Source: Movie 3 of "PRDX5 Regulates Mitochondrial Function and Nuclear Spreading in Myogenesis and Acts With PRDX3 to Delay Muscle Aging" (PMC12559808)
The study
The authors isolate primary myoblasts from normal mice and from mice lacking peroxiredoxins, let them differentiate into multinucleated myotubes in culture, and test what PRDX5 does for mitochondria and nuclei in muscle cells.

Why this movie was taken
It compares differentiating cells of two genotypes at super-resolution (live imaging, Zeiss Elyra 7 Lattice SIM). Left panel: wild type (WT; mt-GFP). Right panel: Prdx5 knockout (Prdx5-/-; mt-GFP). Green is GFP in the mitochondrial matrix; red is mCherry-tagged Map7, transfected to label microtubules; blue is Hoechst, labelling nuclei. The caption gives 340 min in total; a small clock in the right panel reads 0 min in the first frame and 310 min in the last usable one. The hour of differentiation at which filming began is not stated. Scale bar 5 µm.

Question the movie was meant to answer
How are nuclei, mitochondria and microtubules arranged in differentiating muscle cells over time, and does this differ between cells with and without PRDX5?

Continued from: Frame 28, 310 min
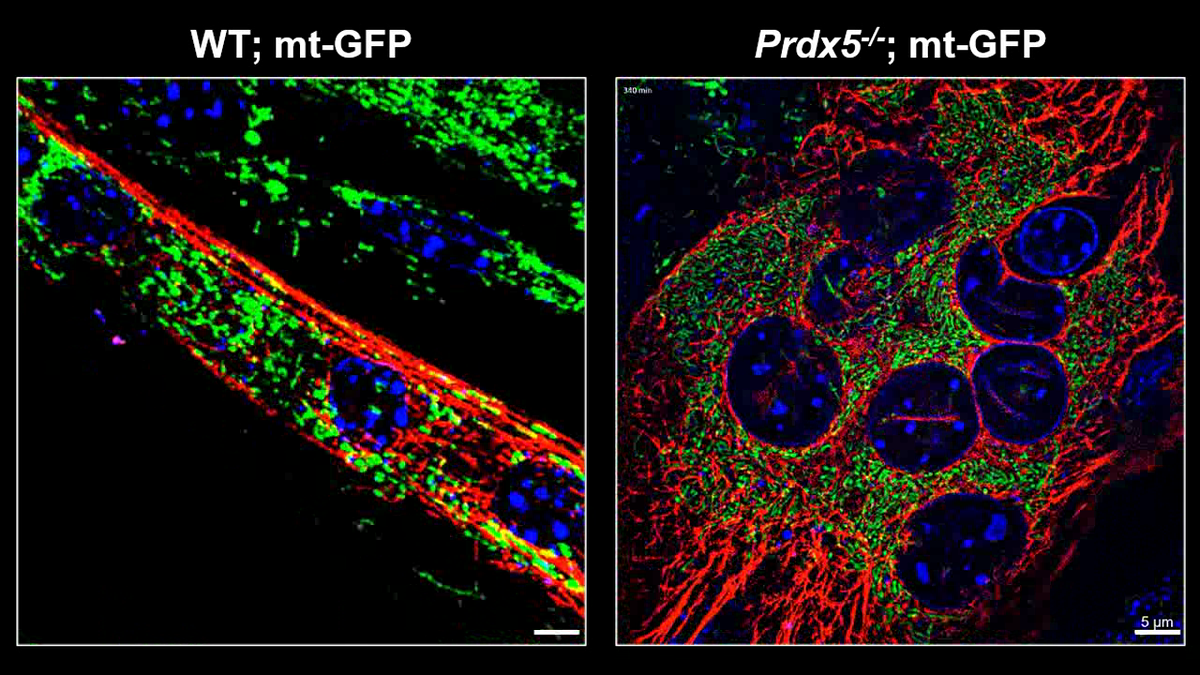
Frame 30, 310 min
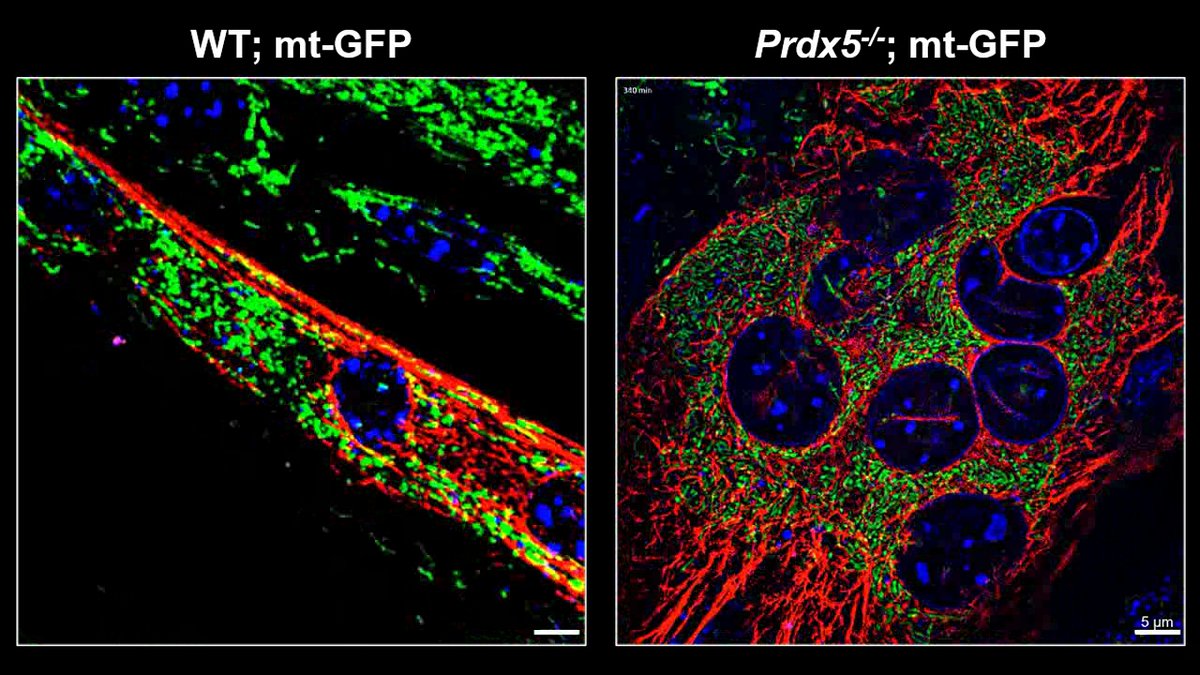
The wild-type myotube keeps spreading its nuclei. The leading nucleus advances about 3 µm and is leaving the field, and the dimmer rear nucleus retreats roughly 2–3 µm. The nucleus between them stays put, as does the spot outside the cell, so stage drift cannot explain the divergence. A stationary nucleus between two departing ones argues against bulk cytoplasmic flow in one direction and suits forces acting on each nucleus, probably from microtubule motors.

Map7 now rims the middle nucleus almost completely and cups the trailing side of the leading one, with filaments filling the space between. Microtubules at both envelopes could slide against each other or carry kinesin-1 pushing the nuclei apart, although a focal change may sharpen these rims. Mitochondria remain in both widening gaps, so organelles still populate the cytoplasm the nuclei leave behind.

The knockout image is a repeat of the previous one with its clock stopped at 340 min, so its stillness here says nothing about nuclear movement without PRDX5. The wild-type panel has no clock, so the time this step took is unknown.

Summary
Differentiating muscle cells must distribute nuclei and mitochondria through one shared cytoplasm; in other muscle work, Map7, kinesin-1 and microtubules nucleated at the nuclear envelope space nuclei (PMC5640514). The wild-type myotube starts with a crowded file of nuclei between parallel microtubule bundles. Its rear nuclei already retreat by 30 min, and a gap that opens by 80 min widens at every later step. The nucleus behind it travels about 35 µm in all, fastest after 240 min, when the closely paired nuclei ahead also part and then double their spacing. A fixed spot rules out stage drift. Mitochondria fill the first gap; microtubules dominate the last. The myotube also slims, from about 20 to 12–13 µm, until its edge withdraws past that spot.

The knockout syncytium keeps about seven nuclei grouped throughout. Most drift together by 6–11 µm, rotate and dent, but neighbours end only up to a few micrometres farther apart. Mitochondria stay packed around the nuclei and, from 150 min, progressively leave the lower periphery, where coarse Map7 bundles remain.

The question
Partly. The layouts clearly differ: wild-type nuclei form a file between axial microtubules, with mitochondria alongside, and spread throughout (0–340 min). Knockout nuclei remain a two-dimensional group rimmed by Map7, with less aligned microtubules and mitochondria concentrated around them (150–340 min). This fits impaired spreading of nuclei and mitochondria without PRDX5, although microtubules still contact nuclei and reach the periphery. In the study's longer movie, another knockout myotube also keeps most nuclei in a mitochondria-rich bulge, although a few travel along its shaft. However, each genotype here is one cell, already different at 0 min in shape and perhaps stage. Causation needs stage-matched replicates and PRDX5 rescue. The movie measures neither peroxide nor mitochondrial function. Only the knockout panel carries a clock, reading 340 min at the end, and the panels update at different moments, so wild-type speeds are approximate. The last knockout image is repeated.

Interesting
Knockout nuclei carry Map7-positive lines, some with mitochondria; one stays with its nucleus from about 80 to 340 min, and another turned with its nucleus between 30 and 80 min. These may be microtubules in flexible envelope grooves. Confidence is moderate; filaments attached above the nucleus remain possible. Lamin labelling with z-stacks, then nocodazole, would test this in both genotypes.

The knockout nucleus facing the upper flanking cell is notched at 200 min, oval at 240, and bean-shaped and Map7-lined by 270–340. At 200 min a bulge apparently of that neighbour sits in the notch. Recurrent denting suggests local pressure on a compliant nucleus. The shape change is fairly certain, its cause uncertain. Volumetric imaging, lamin A/C measurements and local microtubule ablation would help.

Knockout mitochondria leave the lower periphery although Map7 tracks remain. They may simply follow the nuclei, which drift the other way, or outward transport may fail; the loss there is clear, its cause not. Whether individual mitochondria also shorten is unresolved, because image sharpness changes and regions disagree. Tracking single mitochondria, tagging kinesin-1 and its adaptor TRAK1, a matrix peroxide sensor and PRDX5 rescue would distinguish these.

